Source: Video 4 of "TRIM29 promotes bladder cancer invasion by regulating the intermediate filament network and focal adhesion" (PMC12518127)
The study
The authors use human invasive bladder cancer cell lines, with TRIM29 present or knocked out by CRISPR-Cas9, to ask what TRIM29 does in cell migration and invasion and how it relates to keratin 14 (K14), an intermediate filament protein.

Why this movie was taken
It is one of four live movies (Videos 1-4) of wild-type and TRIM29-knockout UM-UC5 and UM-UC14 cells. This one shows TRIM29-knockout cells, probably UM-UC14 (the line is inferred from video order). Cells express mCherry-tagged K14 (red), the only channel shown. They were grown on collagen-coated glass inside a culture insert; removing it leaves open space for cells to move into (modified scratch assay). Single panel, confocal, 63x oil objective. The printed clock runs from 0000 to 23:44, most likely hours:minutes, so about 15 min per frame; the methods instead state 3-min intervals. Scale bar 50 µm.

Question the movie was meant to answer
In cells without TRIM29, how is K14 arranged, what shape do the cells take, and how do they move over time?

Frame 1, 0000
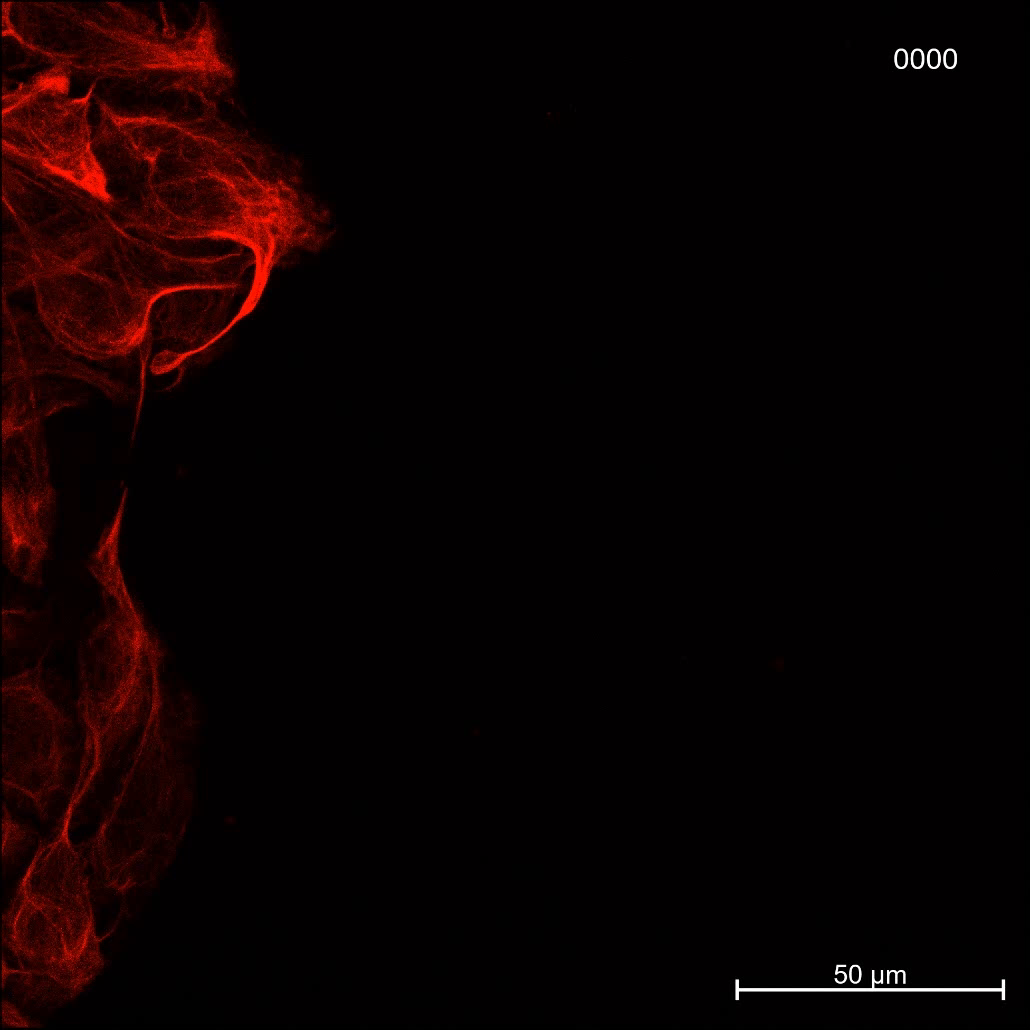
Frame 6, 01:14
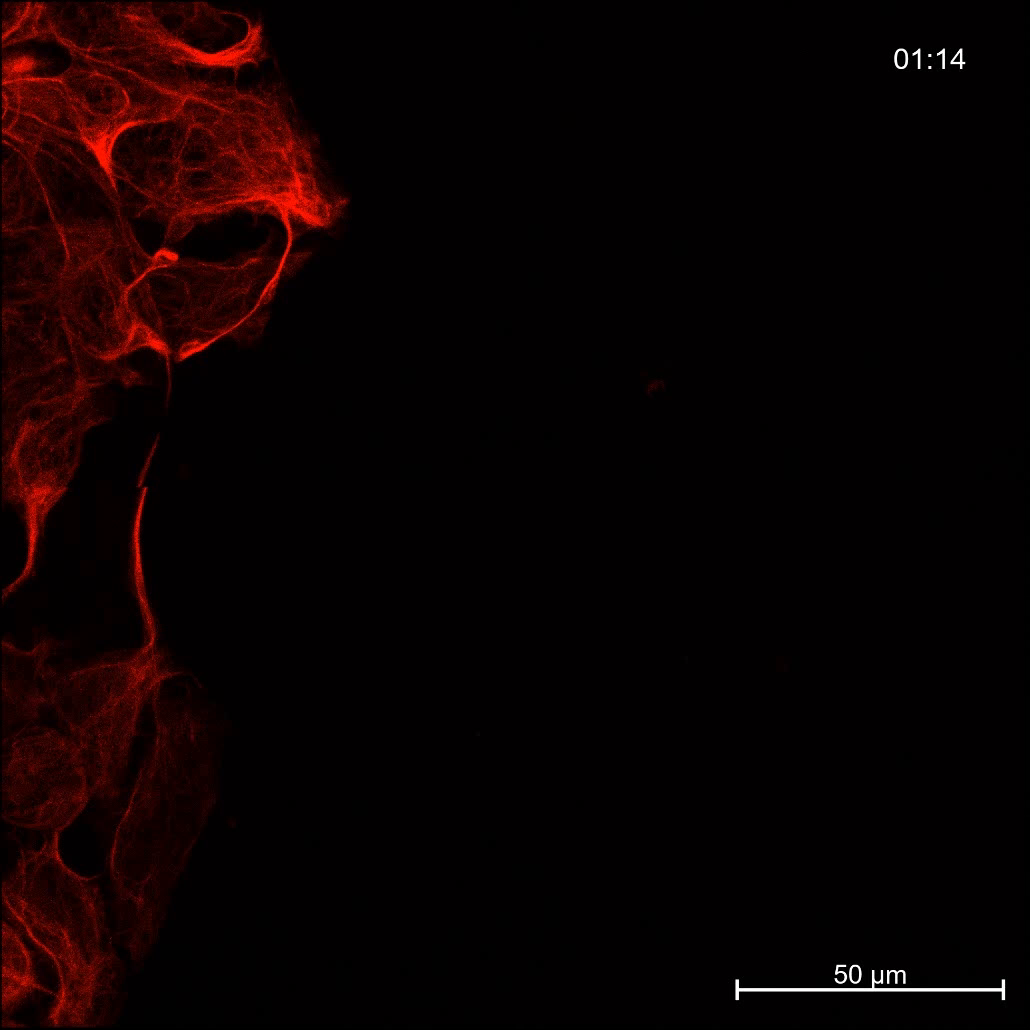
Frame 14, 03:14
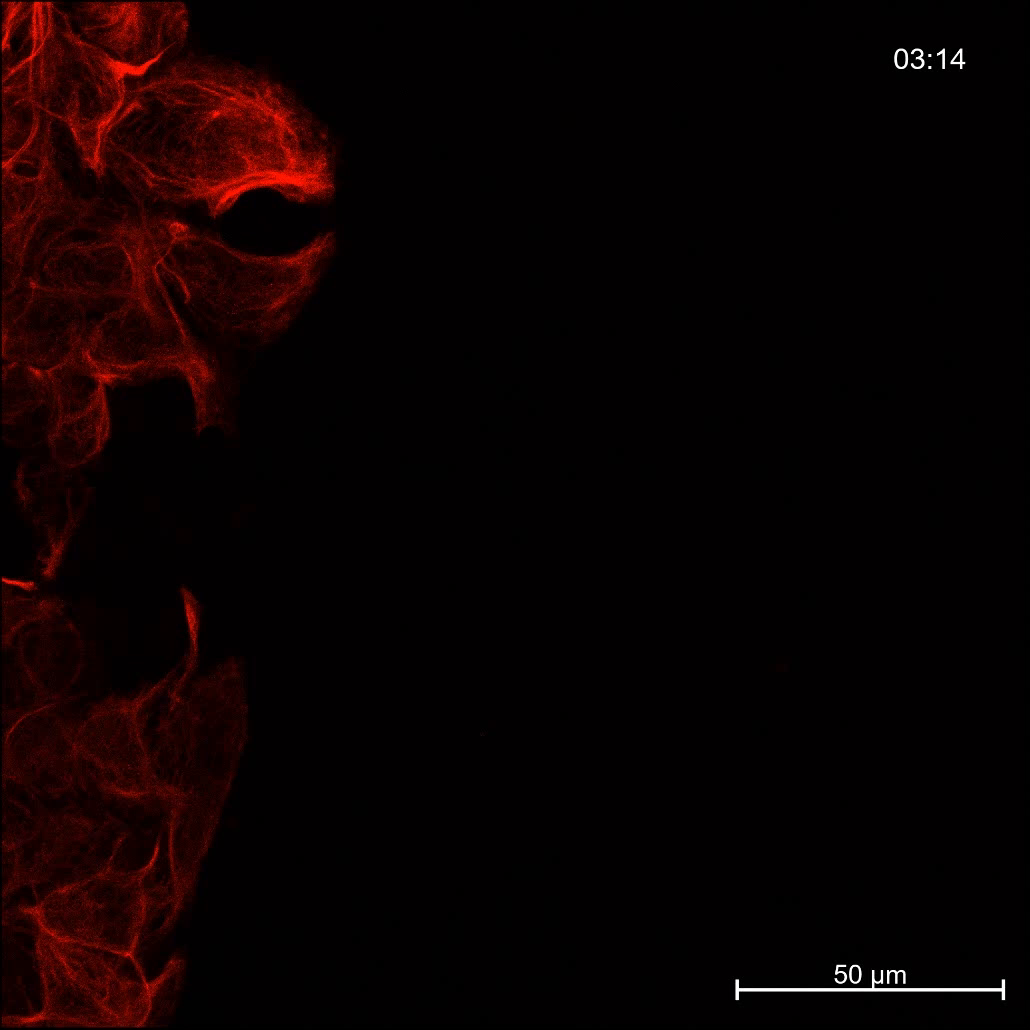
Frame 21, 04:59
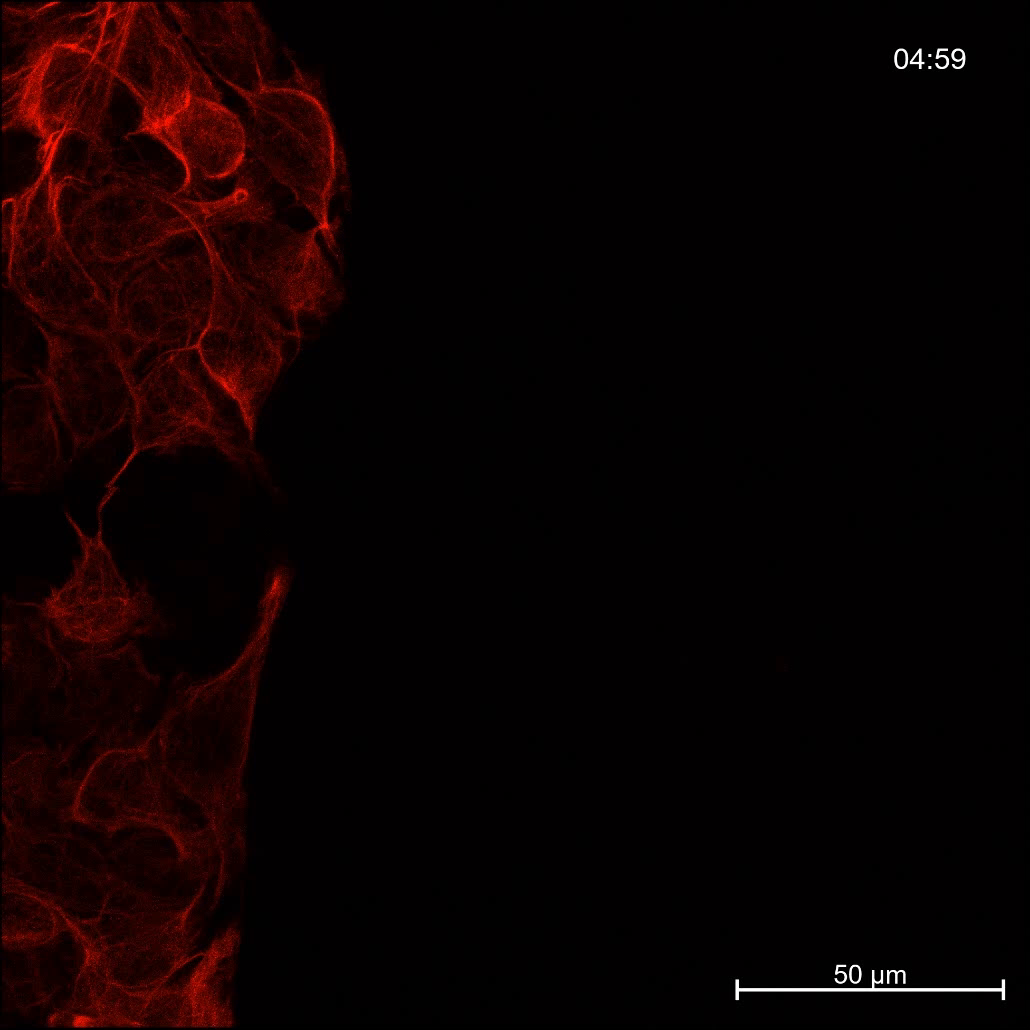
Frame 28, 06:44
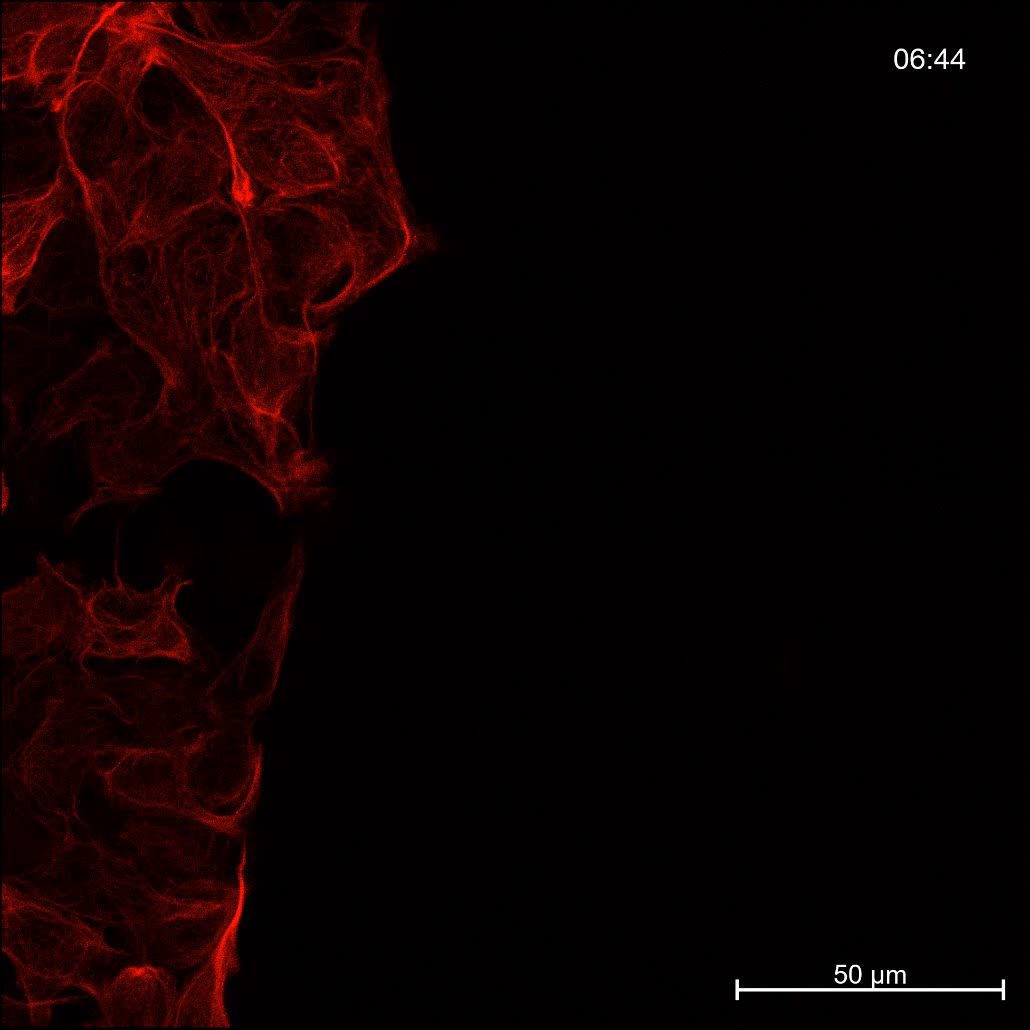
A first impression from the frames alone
A broken K14 bundle ends in a compact hollow ring that persists for hours. Seen: the bundle goes wavy by 00:29 and curls at its end by 01:14. From 01:59 its end is a small, bright ring a few µm across, still present with a dark centre at 04:44-05:14. The cable behind it fades while the ring stays, so it outlasts its own bundle by hours. Known: desmosomes can be internalised whole with keratin attached. Inference: the ring could be an engulfed contact, a bit of neighbour membrane torn off at separation, or a coiled, elastically relaxed bundle. The notes call it only a curled stump and do not explain its closed shape or long life. A second K14 ring of about 4 µm beside the spindle cell at 16:14-16:44 suggests it may not be a one-off.

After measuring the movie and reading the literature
One freed keratin cable ended in a ring
In one event, a taut keratin cable facing a neighbouring bladder cancer cell came loose, went slack, and within about half an hour ended in a hollow ring 2-3 micrometres wide that could be followed for about four and a half hours.

One freed K14 end, out of four tips or freed ends I viewed closely, made a clean ring. At the start of this TRIM29-knockout UM-UC14 movie, a straight K14 arm faces a thick K14 bundle in its neighbour across a thin dark gap. Frames 1 and 2 are the same picture. In the next distinct frame the arm is slack, wavy and double at its tip; then a dense hook; by frames 6-7 a ring on a thin stalk. It measures 2.4-3.0 um, later about 2 um. Its rim is closed over at least 88% of angles in 14 of 19 frames, but poorly in frames 4 and 15-18. It is followed to frame 22, about 4.5 h by the printed clock, and not found in frame 23, where bundles converge.

Two parts of the first reading are narrowed. The stalk is visible to about frame 17-18, so the ring outlives it by about an hour, and the ring itself dims markedly. The second ring (frames 64-69) is real but starts as a larger dim circle between two cells, with no cable end seen to make it.

The cause is untested. The order of events favours mechanics: an unloaded bundle end folds and compacts. Recoil and wavy K14 bundles are known from stretched keratinocytes, though no bundle was seen to leave its anchor there. Three results go against a simple coil. The ring holds signal equal to 20-33 um of stalk, but the arm lost at most about 7 um, within trace error. The thick neighbouring bundle, freed in frames 10-13, withdrew without a ring. A later stump stayed solid. I put folding at about 50%. A K14 shell around an engulfed body, about 35%, fits the even circle in frames 20-22 and the excess signal; internalised desmosomal rings are known, but as desmosomal proteins moving to the centrosome. With one K14 channel the two cannot be separated.

Nothing ties it to TRIM29. No clean ring was seen in the sampled frames of Videos 1-3, though a wild-type tip in Video 3 has a bulb with a dark pocket. Automated counting failed its positive control, so absence is not shown.

The paper describes only disordered K14 and migration; Fig. 2 shows 0, 12 and 24 h, missing the ring, and Supplemental Fig. 4 shows fixed puncta. Ten searches found no keratin ring at a freed cable end. What is left as new is a single well-resolved end state of bundle recoil.

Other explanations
1) K14 shell around a membrane-bound body (engulfed contact or neighbour fragment, vacuole, fluid pocket), about 35%. For: even rim in frames 20-22; signal excess over stalk; a second ring without visible cable-end origin that shrinks and merges; internalised DP/Dsg2 rings after calcium removal, and whole-desmosome uptake at wound edges (PMC4188543). Against: the wavy recoil comes first; bright crescent on one side; no membrane or junction marker; the published rings move to the centrosome.

2) Local K14 aggregate or remnant of a released attachment, about 10%. For: compact 2 um bodies in frames 56-76. Against: hollow, and derived visibly from a bundle.

3) End-on bundle view or imaging artefact, about 5%. For: closure poor in frames 4 and 15-18. Against: the stalk joins the ring in plane; closure of 88% or more in 14 of 19 frames; little saturation.

4) An effect of TRIM29 loss: untested. One ring in one knockout field; a bulb with a pocket in wild type.

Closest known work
NEAREST: PMC2390850 (passages read). K14-GFP keratinocytes under stretch: networks recoil where neighbours detach, bundles become wavy after 50% or more strain, plastic lengthening proposed. Same: K14 bundles go slack and wavy after load. Different: imposed stretch; no bundle seen to leave its anchor; no ring in the passages read. Left as new: a hollow ring as the end state of one freed bundle, followed for about 4.5 h.

PMC4188543 (passages read): half-desmosomes internalise as DP/Dsg2 rings in MDCK/HaCaT after calcium chelation and move to the centrosome. Same: ring-like bodies after loss of contact. Different: desmosomal proteins rather than keratin; desmoplakin knockdown does not stop it; not on a cable end.

PMC7010626 (passages read): desmosome and keratin assembly in expanding HaCaT colonies; no freed-end ring in the passages read.

PMC7840912 (abstract only): mutant keratin granules, different origin.

PMC11352285 (abstract only): migrasomes on retraction fibres; keratin not mentioned in the part seen.

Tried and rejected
First automated ring search gave no output; the second and its stricter linked version were swamped by filament-mesh holes and did not rank the known ring among top tracks, so no counts or absences are drawn. Length conservation as proof of coiling: arm loss of at most about 7 um against 20-33 um of stalk-equivalent signal, with frame 3 (27 um) and frame 9 (20.6 um) traces showing large error: not decisive. 'Ring outlasts cable by hours': rejected, about 1 h. Second ring as a repeat: rejected, no cable-end origin seen. Ring as a regular result of release: rejected, other freed ends lacked it.

